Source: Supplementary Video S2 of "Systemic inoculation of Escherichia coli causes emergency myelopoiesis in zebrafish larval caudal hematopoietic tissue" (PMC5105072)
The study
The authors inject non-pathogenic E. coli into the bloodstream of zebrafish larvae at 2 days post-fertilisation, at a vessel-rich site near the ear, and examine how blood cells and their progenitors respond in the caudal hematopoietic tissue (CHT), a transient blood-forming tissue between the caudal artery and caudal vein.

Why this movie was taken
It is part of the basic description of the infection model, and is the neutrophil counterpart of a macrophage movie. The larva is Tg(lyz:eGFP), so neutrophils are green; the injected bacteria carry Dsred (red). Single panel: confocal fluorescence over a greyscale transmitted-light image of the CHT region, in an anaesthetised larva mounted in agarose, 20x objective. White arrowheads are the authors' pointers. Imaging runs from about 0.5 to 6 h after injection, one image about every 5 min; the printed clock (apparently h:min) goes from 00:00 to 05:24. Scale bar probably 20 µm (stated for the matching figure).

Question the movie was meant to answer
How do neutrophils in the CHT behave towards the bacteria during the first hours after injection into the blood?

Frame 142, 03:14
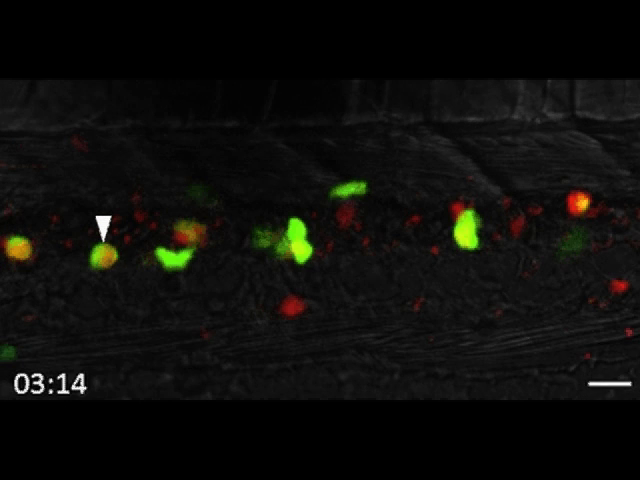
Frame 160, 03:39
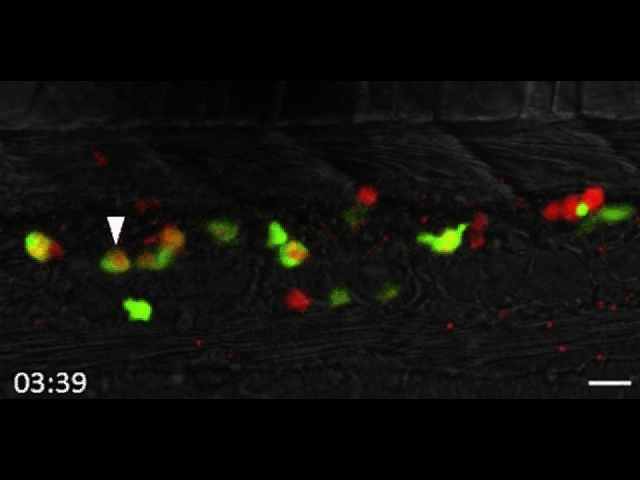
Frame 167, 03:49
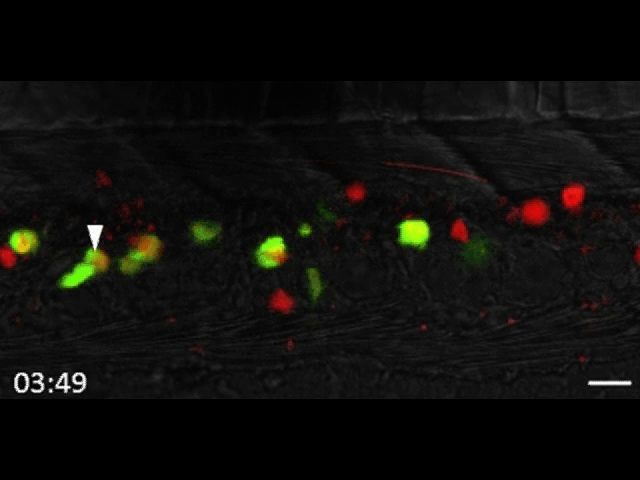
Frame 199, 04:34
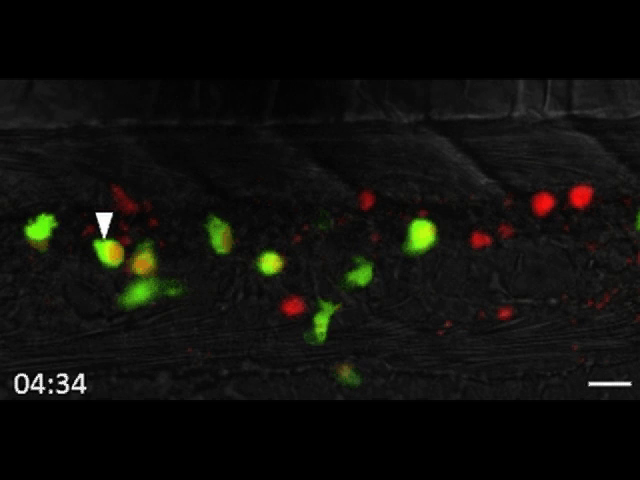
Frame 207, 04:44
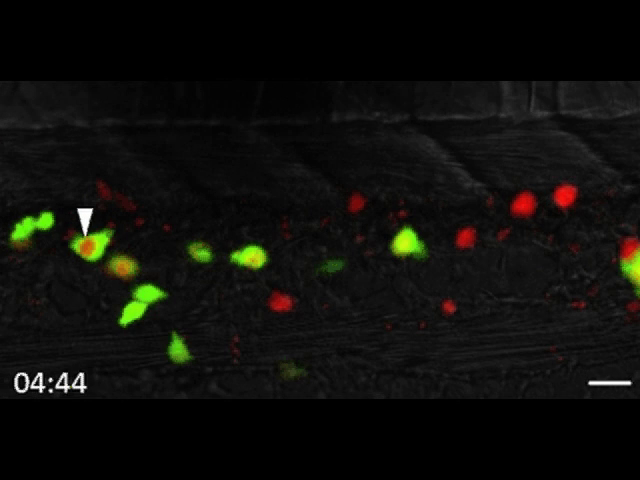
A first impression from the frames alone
A neutrophil may engulf a cell-sized, already loaded body rather than free bacteria. At 03:09 the Dsred body is cell-sized and separate. From 03:14 two neutrophils press on it, and at 03:29 to 03:39 Dsred fills much of one eGFP rim. By 05:24 a smaller Dsred core lies within a round neutrophil. This fits uptake of a dying or fragmented loaded cell followed by compaction, a second round of phagocytosis. At 03:59 two eGFP profiles overlap in a bright lens and by 04:09 only one compact cell is clear, so part of the mixed appearance may come from overlapping neutrophils. The notes propose loaded-cell uptake but do not follow cargo compaction or the partner's disappearance.

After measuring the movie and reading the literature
Neutrophil takes up a cell-sized, bacteria-filled body
In one zebrafish larva, one of five large bacteria-filled red bodies, after lying free for about two and a half hours, appears to be wrapped and swallowed by a neutrophil, but whether it was a dead cell or a bacterial clump cannot be told.

The tests that would settle this cannot be run here: there is no cell, death or membrane marker and no z-stack. The one conservation test available came out against: corrected red falls from 63,600 to 17,200-30,200 on transfer, which clipping in bright green cells may only partly explain.

What is seen is still specific. A round Dsred body lies free from 00:44 to 03:09, tracked in 29 of 30 images, about 11 um across if the bar is 20 um, without eGFP. It is not perfectly fixed; its vertical distance to a red body below closes from about 105 to 80 px. Between 03:09 and 03:14 it leaves its place, two neutrophils are pressed there, and a red focus appears in the pair. The nearest bright neutrophils carried little red just before (maxima 11 and 19), although one showed 64 ten minutes earlier; later the focus reaches 114-140.

Wrapping is gradual and reversible at first. eGFP surrounds three quarters of the core at 03:24, all at 03:39, half at 03:44, and all of it in 5 of 5 images sampled from 04:04 to 05:24; unwrapped bodies score zero in 5 of 5 measurements. The second neutrophil overlaps at 03:59, separates at 04:04 and is gone by 04:09, so the first reader's caution about overlap is right for that image but does not explain the later ring. Which neutrophil kept the cargo is uncertain.

The claimed compaction is not confirmed. Core area falls and recovers, and an unwrapped red body also roughly halves in apparent area.

Only 1 of 5 cell-sized red bodies is clearly taken up. Three are not, two of them despite neutrophil contact, and one is ambiguous. This is therefore one event in one larva, not a rule.

What was eaten is inference. Size, outline and persistence suggest a loaded cell or remnant, and in Video S1 two similar bodies are eaten by macrophages and described as dying macrophages. But the body was left where neutrophils sat in a shared red mass, so a packed aggregate remains a live rival.

In the passages and Figure 1 that I read, the paper reports neutrophil uptake of bacteria and macrophage uptake of loaded macrophages, not this. The nearest paper opened filmed neutrophils engulfing dying Shigella-infected macrophages in zebrafish larvae. What is left is a possible single case with harmless E. coli. A macrophage reporter with a death marker and fast z-stacks would decide.

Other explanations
(1) Uptake of a bacterial aggregate, not a cell (about 0.35). For: the authors say neutrophils gather bacteria on their surface, and the body was left where neutrophils sat in a shared red mass. Against: compact and persistent for 2.4 h. Not excluded. 
(2) Overlap in depth without uptake (about 0.15). For: two overlapping neutrophils, red protruding from the rim at 03:29, 03:44 and 03:54, enclosure falling back to 0.50, tissue shift and focus change at the transfer, red sum not conserved; and after the transfer both cell and lower body are nearly stationary, so staying together is weak evidence. Against: green dips at the core (centre 110, rim 178 at 03:39) and 5 of 5 sampled images from 04:04 are fully enclosed while the cell reshapes. 
(3) A different, already loaded neutrophil arrived while the body left the plane (about 0.1). For: one nearby cell had slight red at 02:59, and images are 5 min apart. Against: low red at 03:09; the loaded neutrophil to the left is seen separately at 03:14. 
(4) Colour bleed or display saturation: against, R/G of the red part reaches 1.0-1.5 versus 0.4-0.6 in plain neutrophils. 
(5) Origin of the body: a neutrophil that lost eGFP between 00:34 and 00:44 rather than a macrophage or endothelial cell. A red lobe already lies beside the neutrophils at 00:19-00:29, so departure is more likely; open.

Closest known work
Nearest: PMC3764221 (opened), zebrafish larvae with Shigella flexneri: neutrophils collect dying infected macrophages and dead infected non-immune cells, filmed in lyz:dsRed larvae, called a scavenger role. Same: animal, neutrophil promoter, live imaging, engulfment of a whole bacteria-filled body. Differs: cytotoxic pathogen and witnessed cell death; it says E. coli is degraded inside macrophages and that cell invasion by it was not seen. It calls its result comparable to a report on M. marinum, which I did not find or open. Left as new: only a possible single instance with non-pathogenic E. coli in the CHT, without a cell or death marker. 
PMC5105072 (opened): same event with macrophages as eaters. 
PMC1716176, PMC10787834 (abstracts only) and PMC10511239 (abstract only): neutrophils clearing apoptotic cells.

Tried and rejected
The first tracker lacked drift correction and swapped onto the upper body; replaced by registered tracking, with the a check track kept only as a view of the upper body. Dsred conservation: came out against, confounded by clipping. Progressive compaction: tested and not found. Partner fusion: rejected. Second neutrophil events: right-edge body not engulfed by 03:29; left orange body blurred and already faintly green, so not counted. Title searches for the E. coli surface-uptake paper and the M. marinum neutrophil paper did not return them.

